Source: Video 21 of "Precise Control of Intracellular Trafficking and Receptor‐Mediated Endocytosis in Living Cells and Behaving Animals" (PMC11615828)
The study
The authors use inducible protein dimerization to link chosen vesicles to the cytoskeleton in living cells, and test what this does to intracellular trafficking.

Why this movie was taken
It is part of the optogenetic version of the tool. A COS7 cell co-expresses LAMP1-mCh-Cry2 (red, labels lysosomes) and EMTB-YFP-CIBN (binds microtubules; not displayed in the frames seen). Blue light (488 nm) makes Cry2 and CIBN bind each other. The whole cell is filmed before, during and after blue light; the on and off times are not stated in the text. Top left: LAMP1-mCh-Cry2. Top right: computed vesicle trajectories, apparently coloured by mean speed (colour scale not given), with the clock in seconds. Bottom: enlargements of the boxed region. The clock runs from 0 to 1265 s, about 5 s per frame. Scale bar 10 µm in the matching figure; the bar in the enlargements is not specified.

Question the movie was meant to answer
Does blue light change lysosome movement, how soon, and what happens after the light is switched off?

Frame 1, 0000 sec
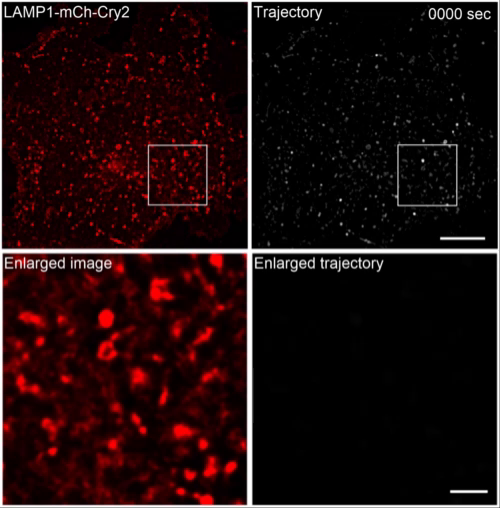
This COS7 cell moves its lysosomes along microtubules, and the experiment is about to test whether tying them to those tracks stops the traffic. From other work, kinesins carry lysosomes outward, largely through the BORC-Arl8 adaptors, and dynein carries them back toward the cell centre; individual lysosomes switch between runs, pauses and local jiggling. LAMP1 spans the lysosomal membrane, so its fused Cry2 should face the cytosol, while EMTB holds CIBN on the microtubules, which are not shown. Blue light should join the two and add many static links that motors would have to pull against. Cry2-CIBN binding reverses in the dark over minutes, so release can be tested too.

At time zero, LAMP1 marks hundreds of separate compartments spread from the cell centre to the periphery, with a modest concentration centrally, probably near the microtubule-organising centre. Nothing suggests gross clumping or collapse of the population. In the enlarged region, one compartment shows a LAMP1 rim around a dark lumen, as expected for a membrane protein; others are compact or elongated, perhaps tubules or neighbouring lysosomes. LAMP1 also labels late endosomes, so the population is probably mixed. No tracks have accumulated, so a single frame cannot reveal motility or whether the dimerizer is engaged.

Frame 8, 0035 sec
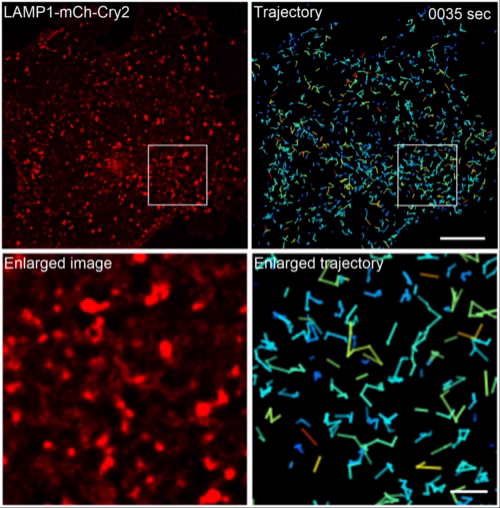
The lysosomes are actively trafficking, with no sign of a cell-wide arrest. This is probably the pre-light baseline, though the frames cannot show the light state. Tracks build up from centre to periphery. Most are short or doubled back, as expected if lysosomes pause, jiggle or switch between kinesin and dynein, while a few extend over several micrometres, suggesting motor-driven runs. If the overview bar is 10 µm, the longer runs average very roughly 0.2 µm/s. Five-second sampling blends bursts with pauses, and some fast lysosomes probably lose their tracks. The growing track density reflects accumulation, not acceleration.

In the enlarged region, most compartments rearrange within 5–10 s, but the rim-labelled lysosome and a compact neighbour come together by 5 s and stay close or touching as they shift position. The dark lumen persists, so they have not visibly merged. Tethering or a transient kiss-and-run contact is possible, but content exchange cannot be seen.

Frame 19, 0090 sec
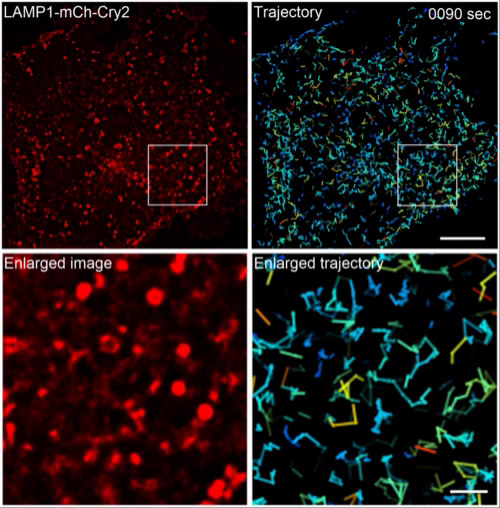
The cell keeps trafficking its lysosomes, with no arrest by 90 s. New multi-step tracks, including several faster ones, appear alongside compact, doubled-back paths, so motors are still making some runs. Bright lysosomes outside the enlarged region take 5 s steps with a median of about 0.045-0.05 µm/s throughout. Older tracks now fade, so, refining my earlier point, track density is not a simple running total.

Within the enlarged region, mobility is uneven. From about 70 s, several large lysosomes look rounder than the stretched profiles seen at 35-55 s, and they differ in how far they go: one covers about 1.8 µm between 75 and 90 s (roughly 0.12 µm/s, if the overview bar is 10 µm), while two near neighbours shift only about 0.4-0.9 µm. Such differences suit independent runs and pauses, and the rounder shape could reflect less pulling by opposing motors, separation of neighbours or rotation.

The rim-labelled lysosome stays near its earlier position until 85 s and is clearly apart from its compact neighbour by 70 s, with its lumen still dark. Their contact was therefore transient and did not end in full fusion; a brief kiss-and-run exchange remains possible.

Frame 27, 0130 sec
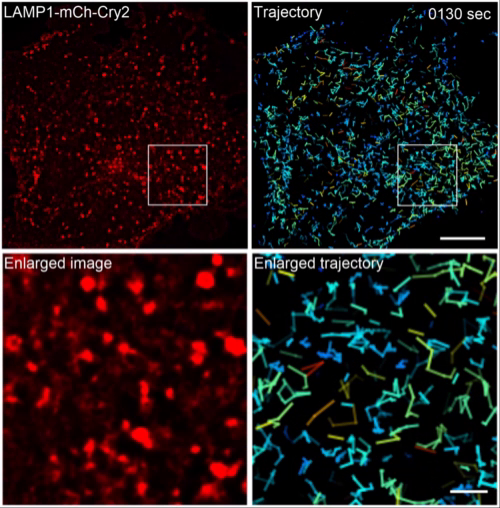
The lysosomes are still being moved actively, at the same median step speed as before (about 0.05 µm/s). Between about 105 and 130 s, what is probably one large lysosome in the enlarged region shifts progressively in one direction by about 2-3 µm (if the overview bar is 10 µm), lengthening on the way. That averages about 0.1 µm/s, slow for a motor and consistent with runs broken by pauses or opposed pulling. Another large one heads outward, and new multi-step tracks keep appearing across the cell.

The rim-labelled lysosome changes appearance rather than breaking up: its LAMP1 ring is thin and broken at 105 s and irregular with strand-like neighbours at 115 s, yet a clean ring with a dark lumen is back at almost the same place at 120 s, before it becomes unrecognisable by 125 s. The return of an intact ring favours tilting, passing neighbours or movement through focus over lasting membrane breakdown; brief deformation remains possible. The cell-wide lysosome distribution is otherwise unchanged.

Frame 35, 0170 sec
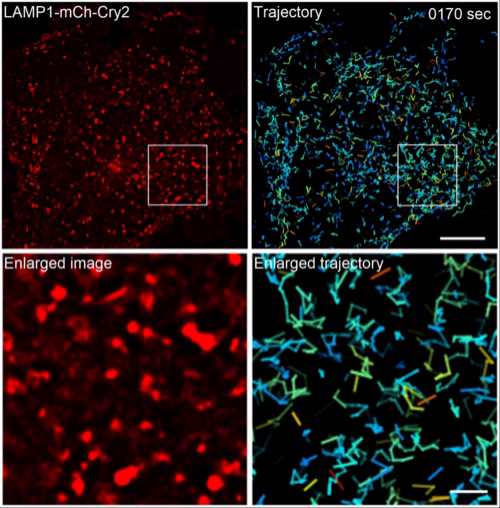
The lysosomes remain under active transport, with no cell-wide slowdown through 170 s. New multi-step tracks keep replacing fading ones, and the population stays spread from centre to periphery, so nothing yet points to engaged tethers.

In the enlarged region, two large lysosomes about 3-4 µm apart at 130 s converge. One covers roughly 2 µm by 145 s, then slows; the other drifts inward until they touch by 165 s. At 170 s they still form a two-lobed pair, which favours docking or close contact over completed fusion; overlap at different depths is also possible. Another large lysosome shifts outward by 145 s, returns by 155 s, then heads toward the nearby cell margin. Such reversals suit alternating kinesin and dynein control and argue against firm anchoring.

A further lysosome grows a tail by 165 s that looks like a thinly linked second body at 170 s: possibly tubulation before fission, or just a passing neighbour.

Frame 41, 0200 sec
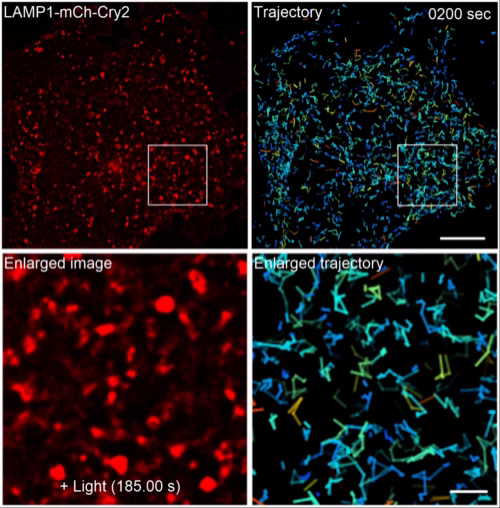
Blue light, marked from 185 s, has already braked the cell's lysosomes; everything before this was baseline. In the first lit frames, bright lysosomes across the cell take 5 s steps with a median of about 0.026-0.03 µm/s, against about 0.05 µm/s in the dark, and steps faster than 0.15 µm/s fall from about 10% to 3%. So many lysosomes slow together suggests that Cry2 is binding microtubule-bound CIBN and adding links that motors must pull against.

The true onset is hidden. Between 180 and 185 s the lysosomes jump as far as they normally travel in about 25 s, so filming probably paused there, and light may have begun acting before the first lit frame.

In the enlarged region, many large and small lysosomes stay recognisable from 185 to 200 s and shift only slightly. The hold is incomplete: one elongated lysosome still travels about 1.5 µm by 200 s. It may carry too few links, or its motors may break or drag them. The docked pair is still two-lobed at 180 s but cannot be followed across the jump, so the compact, tailed body at 185 s does not show that it fused. The tail lies apart from that body by 200 s. Fading tracks still include pre-light movement, so they lag the response, and the cell-wide spread is unchanged, as expected from anchoring in place.

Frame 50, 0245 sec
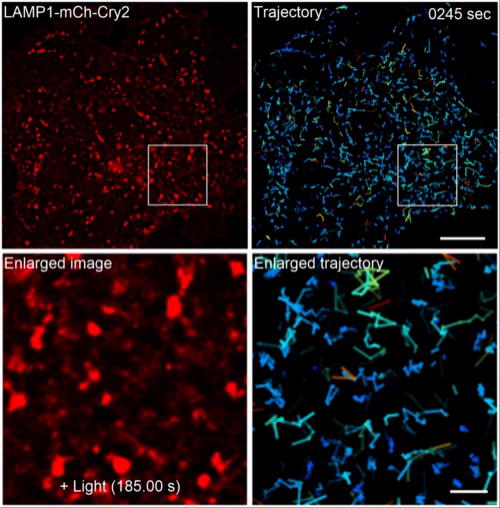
The brake on lysosome traffic holds across the cell and deepens only slightly. Median 5 s steps, already down to about 0.026-0.03 µm/s in the first lit frames, are about 0.023 µm/s by 220-245 s, so most of the slowing came early. The displayed tracks now catch up: longer, faster pre-light paths fade and leave short, compact, slower ones from centre to periphery, as expected if Cry2-CIBN links hold against the motors. Blue-light stress could also slow transport, but in the study's cell that was lit in one spot, lysosomes inside the spot slow to less than half while those outside keep their speed, so the effect is local and not a whole-cell shutdown.

In the enlarged region, some compartments still rearrange from 200 to 215 s, but from about 220 s several hold their places. Two compact lysosomes move no more than a few tenths of a micrometre over the next 25 s, and a large one shifts only about 0.5 µm in 45 s. Remaining jiggle could come from flexing microtubules or slack in the tethers. Small compartments still rearrange and a few fast tracks persist, though some may be linking errors.

The large lysosome also stretches, and its neighbour becomes strand-like. Membrane adhering along a microtubule could do this, as could motors pulling against anchors. The population neither clusters nor collapses centrally, fitting anchoring in place.

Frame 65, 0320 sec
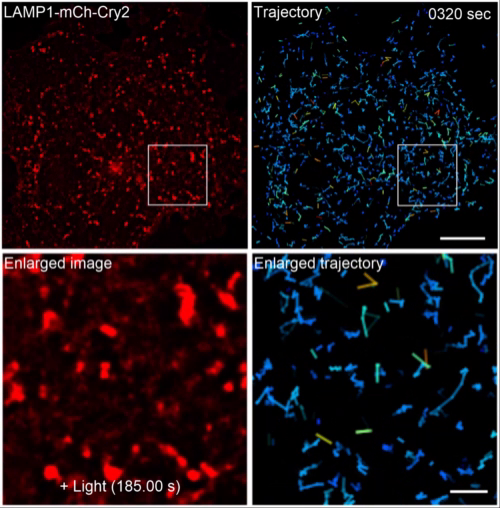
The blue-light brake holds at nearly the same depth, as if Cry2-CIBN links are maintained faster than motors can pull lysosomes free. From 245 to 320 s, median 5 s steps stay near 0.024 µm/s, about half the dark value, and only about 2% exceed 0.15 µm/s. Some of this residue is ordinary jiggle, so directed travel is probably cut by more than half. The displayed tracks turn mostly short and slow as the last pre-light paths fade, which reflects the display catching up more than further braking.

In the enlarged region, several large lysosomes drift only about 0.5-0.7 µm in 75 s, yet they still change shape. The held one and its strand-like neighbour become a single elongated profile with a small LAMP1 loop by 310 s, through fusion, close docking or overlap. Another group opens into paired strands, then compacts. Anchoring therefore restrains travel more than membrane remodelling.

Escape continues: one track covers roughly 3 µm at low speed, perhaps a motor dragging against or stepping between tethers. Two compact lysosomes also creep together into an apparently touching pair by 320 s. The population stays dispersed.

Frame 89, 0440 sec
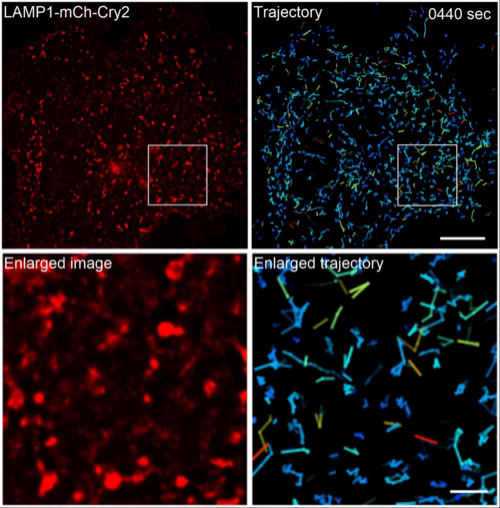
Blue light goes off at 365-370 s, and the lysosomes begin to regain mobility, probably as Cry2-CIBN links fall apart in the dark. The first recovery is small: median 5 s steps rise from about 0.021 µm/s at the end of the light to about 0.028 just after it and 0.029 at 400-440 s, still well below the pre-light 0.05. Filming again seems to skip between 365 and 370 s, where lysosomes jump farther than in any other lit step, so some dark time probably passed unseen. Fresh tracks become denser and more are multi-step, though many remain short and slow. Some faster steps already appear at 340-360 s, consistent with a leaky brake. In other work, a LAMP-mCherry-CRY2 fusion also lets go of its CIB partner on mitochondria in the dark [PMC9314359]. This return argues against lasting light damage.

In the enlarged region, the elongated profile resolves into a ring-shaped lysosome and a compact neighbour by 340 s. They stay close through 400 s, then are about 2 µm apart at 420 s and 3 µm at 440 s. The compact one moves roughly 1.2 µm between 400 and 420 s, after little travel in the light, as expected if motors now meet fewer tethers. The separation favours docking or overlap over my earlier alternative of fusion. The ring's tail at 420 s and its neighbour's side lobe at 440 s could be tubulation, or adjoining compartments.

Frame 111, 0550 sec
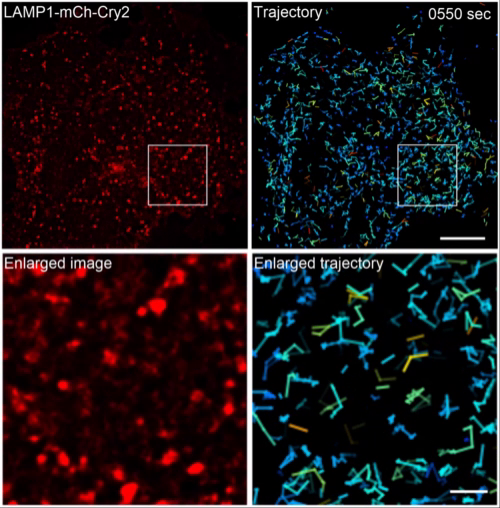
The lysosomes keep regaining mobility in the dark, now 180-185 s after the blue-light marker disappeared on the clock, probably because Cry2 is reverting and releasing CIBN, leaving motors fewer links to break. From 440 to 550 s, compact, slow tracks give way across the cell to more open, multi-step paths at intermediate speed. Median 5 s steps climb steadily, from about 0.034 µm/s at 440-460 s to 0.038 at 480-500 s, then stay near 0.04 after about 500 s, roughly four fifths of the pre-light value. Lysosomes may move again before every tether is lost, once too few remain to stop a motor, so some Cry2-CIBN pairs probably persist. Dimmer LAMP1 signal may add linking errors to the zigzag tracks.

In the enlarged region, recovery is uneven. The ring-shaped lysosome and its compact neighbour, about 3 µm apart at 440 s, close to roughly 2 µm by 475 s and stay near each other without visibly merging. The neighbour's side lobe changes direction, and a curved tail at 530 s is gone by 550 s: tubulation with retraction or fission, or a passing compartment. The population stays dispersed, so release has not biased transport inward or outward.

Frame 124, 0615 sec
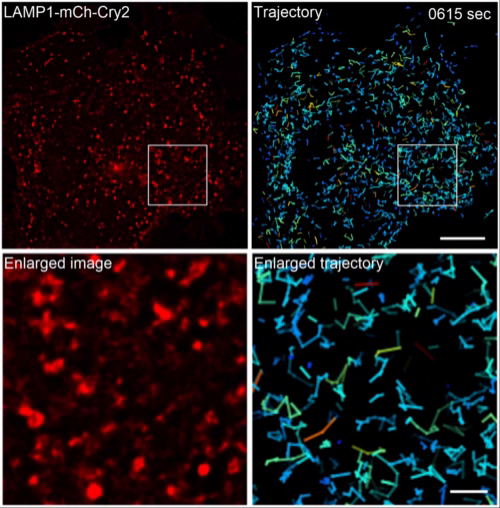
The lysosomes stay mobile in the dark, now 245-250 s after the blue-light marker disappeared, and the recovery has levelled off. From 550 to 615 s, the cell keeps adding multi-step tracks, mostly at intermediate speed with a few faster steps, and median 5 s steps hold near 0.041 µm/s, somewhat below the pre-light 0.05. Enough Cry2-CIBN links have probably let go for ordinary pauses and reversals to limit travel; residual tethers or dimmer LAMP1 signal could explain the remaining shortfall.

In the enlarged region, a large compact lysosome touches or overlaps its small neighbour and the nearby ring-shaped compartment around 570 s, then draws into a teardrop by 580 s. It is round and apart from the now strand-like ring by 605 s, and moves roughly 1 µm away by 615 s. Transient docking with membrane stretching fits; the small neighbour may have fused, but could be hidden or have left. Two other bodies, side by side at 595-605 s, move apart by 615 s, as expected if motors pull freely. The population remains dispersed.

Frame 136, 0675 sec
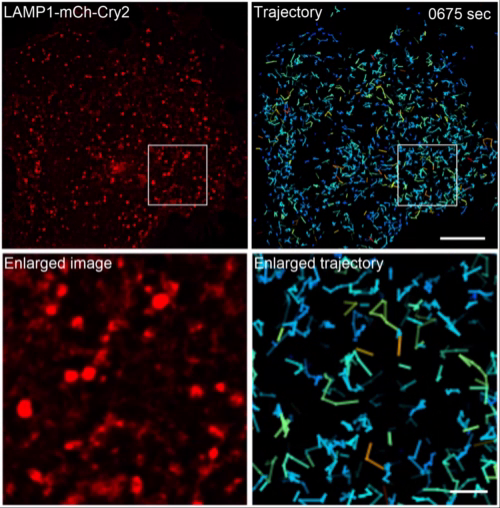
The lysosomes remain mobile in the dark, now 295-315 s after the blue-light marker disappeared, and recovery still looks like a plateau. Across the cell, tracks are mainly multi-step and of intermediate speed, with scattered faster ones and perhaps slightly lower density, so tethering does not return.

Individual lysosomes still differ widely. In the enlarged region, a large one, ring-shaped at first, drifts only about 0.5 µm in 60 s while neighbours rearrange; a pause, or a few surviving Cry2-CIBN links, could hold it. Two compact lysosomes close from roughly 2 µm apart at 645 s to about 1 µm, nearly touching, at 675 s. One has a short tail at 665 s, then a beaded strand about 3 µm long leads away from it: perhaps a tubule drawn out by motors, or small compartments lined up on one microtubule. Another lysosome meets a ring-shaped neighbour around 645 s, but a small ring is still visible beside it at 655 s, favouring docking or overlap over complete fusion.

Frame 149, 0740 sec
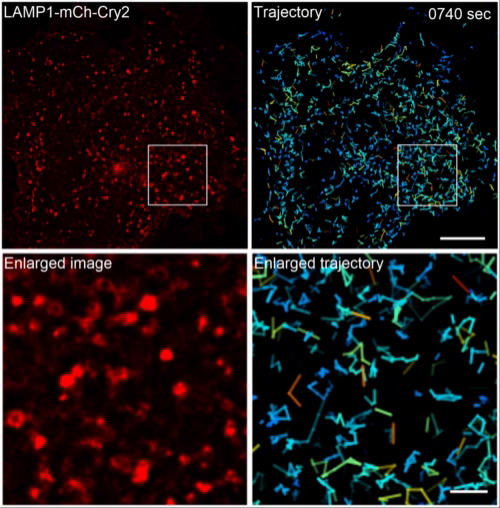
The lysosomes stay mobile in the dark, 360-380 s after the blue-light marker disappeared, with no return of the brake. From 675 to 740 s, the cell keeps adding multi-step tracks of mixed speed without a clear overall acceleration, so the plateau persists; ordinary motor regulation probably dominates, though leftover tethers are not excluded.

In the enlarged region, the ring-shaped lysosome leaves its large neighbour and is about 3 µm away by 710 s, confirming docking rather than complete fusion. The large one hops about 1 µm between 695 and 710 s, then largely pauses. A small compact lysosome barely moves at first, then travels roughly 1.5 µm outward from 710 to 740 s, suggesting a kinesin-led run.

The two touching lysosomes swivel around each other while staying paired, so contact can outlast 60 s without visible merging. The beaded strand beside them is gone by 685 s, and another appears by 710-720 s: short-lived tubules, or compartments sharing a track.

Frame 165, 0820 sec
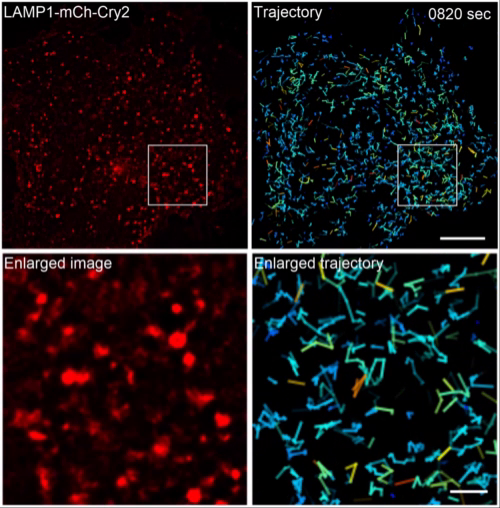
The lysosomes remain mobile in the dark, about 450 s after the blue-light marker disappeared, with no renewed braking or clear acceleration. Across the cell, multi-step tracks of mixed speed keep replacing older ones, so the plateau continues and ordinary motor control probably sets the pace.

In the enlarged region, the touching pair separates to about 2 µm by 750 s, touches again by 780 s, parts once more to roughly 1.4 µm at 790 s, and is rejoined by 795 s, looking like one two-lobed body by 805-820 s. Such repeated parting shows that the earlier contacts were docking; the new one could be docking, overlap or early fusion.

A large lysosome creeps at first, then covers about 2 µm between 780 and 805 s and stops beside a compact one. Its brief tail at 795 s points opposite to its travel, as expected for membrane drawn out behind a motor-pulled organelle, though a strand-like neighbour appears there at 805 s. Meanwhile a ring-shaped lysosome stays within about 0.5 µm while its rim becomes irregular: a pause or a leftover tether, with deformation or focus altering its outline.

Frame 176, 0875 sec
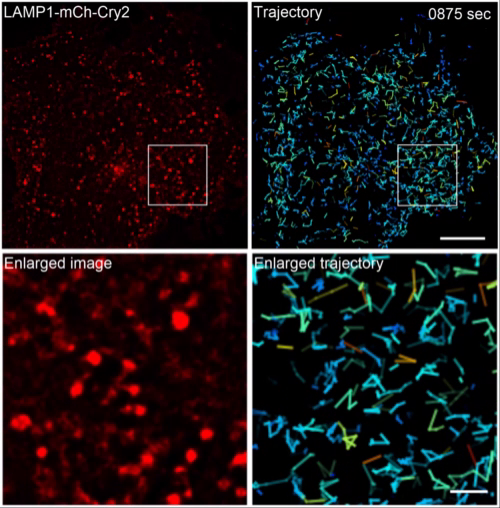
The lysosomes remain mobile in the dark, 495-515 s after the blue-light marker disappeared, and the cell shows neither renewed braking nor a further rise in speed. Multi-step tracks of mixed speed keep forming from centre to periphery, so the plateau holds, probably set by ordinary motor regulation.

In the enlarged region, the two-lobed body turns and looks more compact by 840 s, stretches again by 850-855 s, then resolves into two lysosomes about 2 µm apart by 875 s. This makes stable fusion unlikely and favours prolonged docking or overlap; a brief fusion followed by fission cannot be ruled out. Nearby, two small compartments side by side at 850 s give way to a roughly 2 µm strand with a bright tip at 855 s, and separate spots by 865 s. A tubule drawn out by a motor and then cut or retracted would fit, as would compartments briefly lined up on one microtubule.

The large round lysosome moves only about 1 µm in 55 s, while its compact neighbour pulls away from it by 840-850 s, so mobility still differs between close neighbours.

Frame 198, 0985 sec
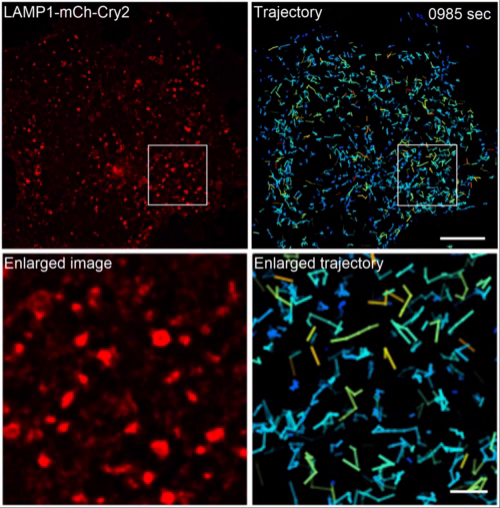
The lysosomes stay mobile in the dark, 615-620 s after the blue-light marker disappeared, and the plateau continues. From 875 to 985 s, the cell keeps forming short multi-step tracks of mixed speed, with no renewed braking, and the population stays dispersed. By now ordinary motor switching probably sets the pace.

In the enlarged region, the large round lysosome shows that kind of control. It creeps about 2.5 µm one way by 950 s and is still there at 955 s; at 960 s its place is empty and what is probably the same body lies about 3.5 µm back, toward the cell centre, where it then pauses until 970 s. That step, about 0.7 µm/s, suggests a dynein-led run after a slow phase, a speed hard to reach against many tethers; a different lysosome coming into focus is the alternative.

The two lysosomes that separated at 875 s draw within about 1.1-1.5 µm between 900 and 930 s but do not rejoin, ending about 3 µm apart, which further favours docking. One barely travels until 965 s while lengthening, then shifts about 1 µm: a pause with membrane stretching, or a small neighbour overlapping it.

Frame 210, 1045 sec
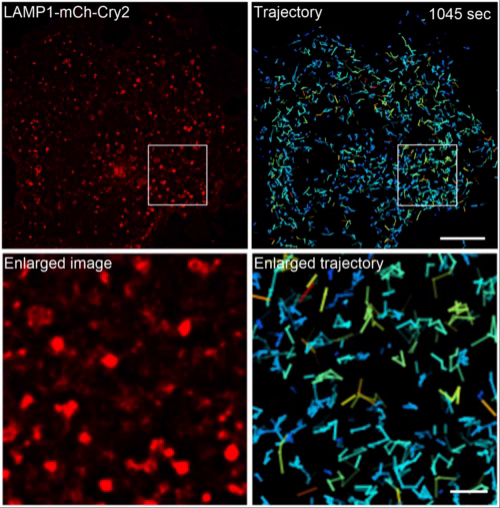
The lysosomes remain mobile in the dark, 675-680 s after the blue-light marker disappeared, and the cell still forms tracks of mixed speed without renewed braking or a clear further rise. The plateau continues, so ordinary motor regulation probably governs movement.

In the enlarged region, what is probably the large lysosome that ran inward at 955-960 s now reverses. It shifts only about 0.4 µm by 990 s, then covers about 3 µm in the next 5 s, away from the cell centre and back close to where it started, slows to about 1 µm over the next 10 s, and nearly stops before it is no longer recognisable by 1025 s. At about 0.6 µm/s, this burst suggests a kinesin-led run with little resistance, perhaps along the same microtubule path; a fresh multi-step track follows the route.

Neighbours behave differently: one compact lysosome stays within about 1 µm for 60 s while another drifts away from it, widening their gap from roughly 1.5 to 3 µm. A dim, ring-shaped one also barely travels. Such local pauses need no surviving tethers.

A small lysosome closes on an elongated one by 1005-1015 s; they form a beaded line by 1025 s and a lobed cluster by 1045 s, fitting docking or overlap, with fusion unproven.

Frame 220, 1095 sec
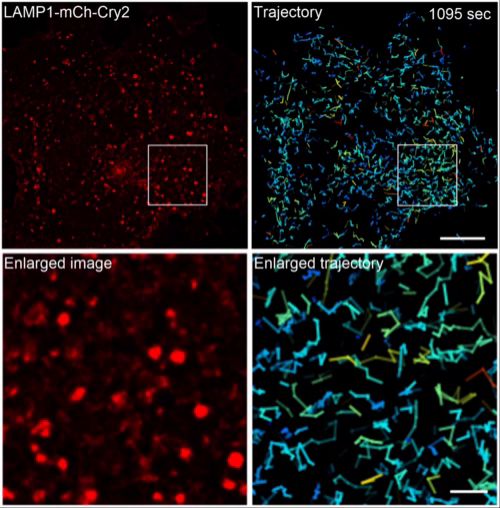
The lysosomes remain mobile in the dark, 715-735 s after the blue-light marker disappeared. Open, multi-step tracks of mixed speed keep forming across the cell, so the plateau holds, with ordinary motor regulation still the likeliest control.

In the enlarged region, lysosomes move in bursts and stops. One travels roughly 2 µm by 1070 s, its membrane drawn into a tail at 1060 s and a teardrop at 1070 s, then pauses. What is probably a second lysosome covers about 2 µm between 1070 and 1080 s and nearly meets it by 1095 s; the teardrop splitting in two is the alternative. Another moves about 1.5 µm in the same 10 s, then also stops.

The dim, ring-shaped compartment stays within about 0.3 µm throughout, while a bright neighbour moves about 1 µm to lie beside it: a long pause, or a local anchor. A lobed body sheds a small companion by 1080 s, suggesting undocking or fission.

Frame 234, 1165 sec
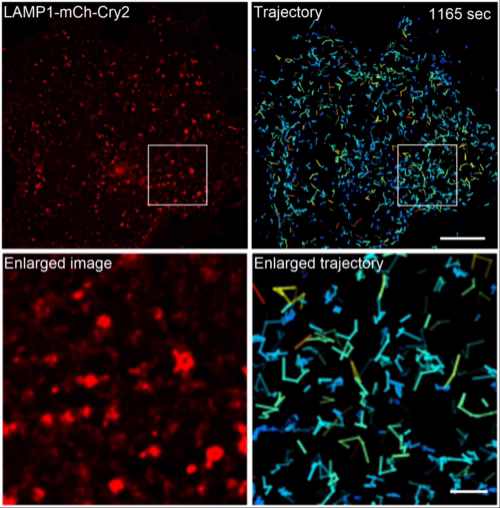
The lysosomes remain mobile in the dark, 785-805 s after the blue-light marker disappeared, and faster steps still occur. Tracks across the cell look somewhat sparser and shorter by 1165 s, but neighbours keep rearranging, so fewer detections from dimming LAMP1 are likelier than renewed tethering.

In the enlarged region, the two lysosomes that nearly met at 1095 s come together by 1105-1120 s and look like one oval body at 1130 s. It stays within about 1 µm, stretches by 1155 s, then shows a LAMP1 rim around a dark lumen with several short projections at 1165 s. Fusion followed by membrane budding or tubulation would fit, as would docking with small compartments clustered around it. Another large lysosome is briefly three-lobed at 1155 s, then compact again.

The dim, ring-shaped compartment still moves less than about 0.5 µm, while its bright neighbour travels roughly 2 µm away, mostly after 1120 s. A long pause or local anchor remains possible, but the neighbour is evidently free.

